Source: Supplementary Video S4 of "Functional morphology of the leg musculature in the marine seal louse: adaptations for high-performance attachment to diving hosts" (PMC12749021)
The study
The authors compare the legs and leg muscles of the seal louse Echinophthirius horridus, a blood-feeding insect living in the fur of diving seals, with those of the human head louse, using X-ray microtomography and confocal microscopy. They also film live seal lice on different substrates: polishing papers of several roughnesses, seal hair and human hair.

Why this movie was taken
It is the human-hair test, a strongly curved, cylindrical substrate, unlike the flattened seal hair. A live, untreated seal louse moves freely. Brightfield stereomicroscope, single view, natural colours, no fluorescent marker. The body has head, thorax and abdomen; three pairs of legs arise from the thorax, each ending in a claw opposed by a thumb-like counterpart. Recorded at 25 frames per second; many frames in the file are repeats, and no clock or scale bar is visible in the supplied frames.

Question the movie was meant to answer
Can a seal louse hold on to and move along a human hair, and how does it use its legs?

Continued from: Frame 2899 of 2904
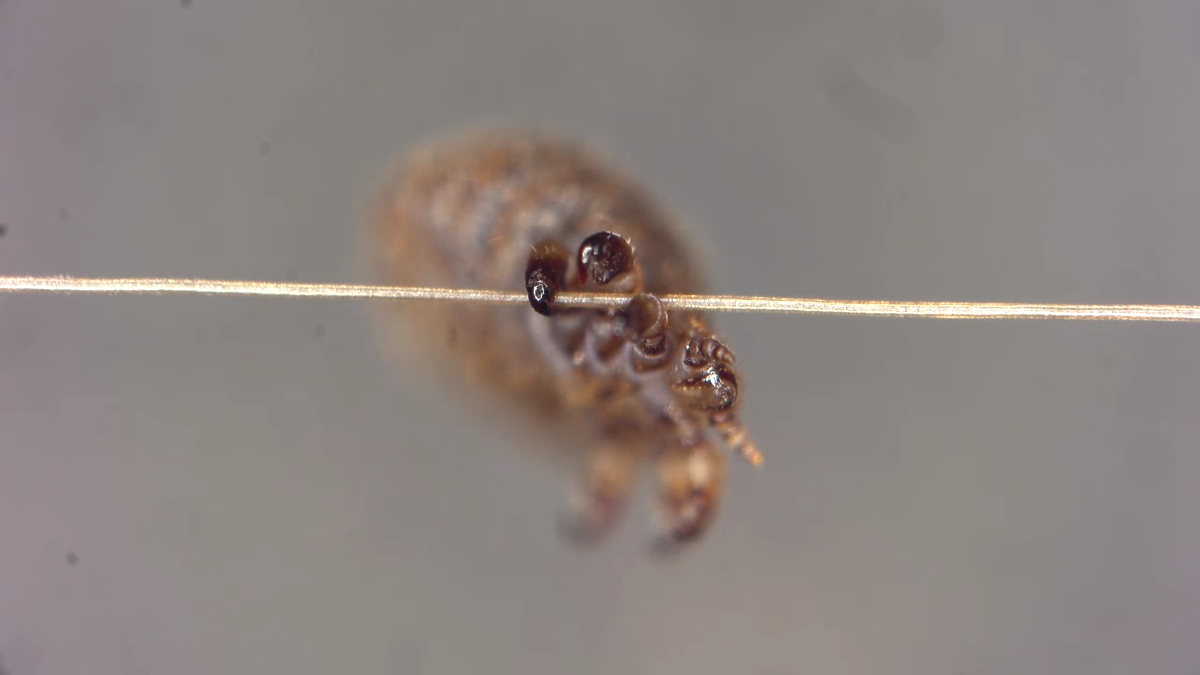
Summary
The seal louse holds a hair with leg-tip clamps: a claw, closed by a flexor muscle in insects generally, opposes a thumb-like counterpart, and in this species soft pads press the hair from both sides (PMC10770372). At playback times, it first walked headward by roughly a third of its body length (0–3 s), using only the three legs on one side and re-gripping in turn while at least one claw anchored. After one more step it pivoted, placed a claw from the opposite side (by 19 s), and shifted its weight to that side, probably reversing its heading (19–26 s). After a search it walked nearly half a body length (about 29–36 s), brought its hind claw up again (37 s), and made one more short pull before the front claws let go (about 45 s). That hind claw then kept its place on the hair to the end, about 79 s in all, while the body swung around it and other legs searched. The middle leg hooked the hair beside it at times, and a brace from the far side (about 77 s) and a later three-claw stance brought no pull. From about 83 to 116 s, one clamp apparently carried the body.

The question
The movie answers partly. Yes, a seal louse can hold a fibre taken to be human hair: claws cross it in frames 1, 649, 919, 1933 and 2899, and one hind claw, set down by about frame 919, does not slide along the hair through frame 2899, apparently alone from about frame 2090. It can also walk, pulling with the legs of one side while claws release and re-grip in sequence (frames 1–111, 655–919, briefly after 919). Opposite legs usually swing free, but can take over support during a turn (frames 469–643). Walking was brief, and shifts of fibre or view blur some distances. With one animal, no force measurement and no seal-hair comparison here, the movie cannot show whether human hair hinders it.

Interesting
1. The hind leg is the main anchor. Whenever one clear clamp remained, it was a hind claw, always the one on the side used after the turn; before it, middle and hind claws held together. Forelegs mostly reached or probed. This suggests a division of labour between legs, but confidence is low to moderate, because it rests on one leg and overlap hid some holds. Test: score grip duration per leg in many lice and measure pull-off force leg by leg.

2. A closed clamp resists sliding along the hair yet lets the body rotate. Seal lice on seal fur held on average about 4500 times their weight (PMC10770372), so one clamp carrying the body is plausible. The behaviour is fairly certain; whether pad friction, a stiff hook or muscle tension holds a hair so much thinner than the hook's curve is a guess. Test: vary fibre diameter, measure axial force and torque, and compare living with freshly dead or anaesthetised lice.

3. Stepping order stayed the same on both sides of the body: foreclaw, hind claw, middle claw, and round again. Timing changed: early on, the hind claw followed the foreclaw within about 0.4 s; later it waited about 0.6–1.2 s and once skipped its turn. A fixed sequence with touch or load deciding when each claw may lift would fit. Confidence is moderate, given few cycles. Test: track claws at high speed on different fibres, with and without claw-tip contact.

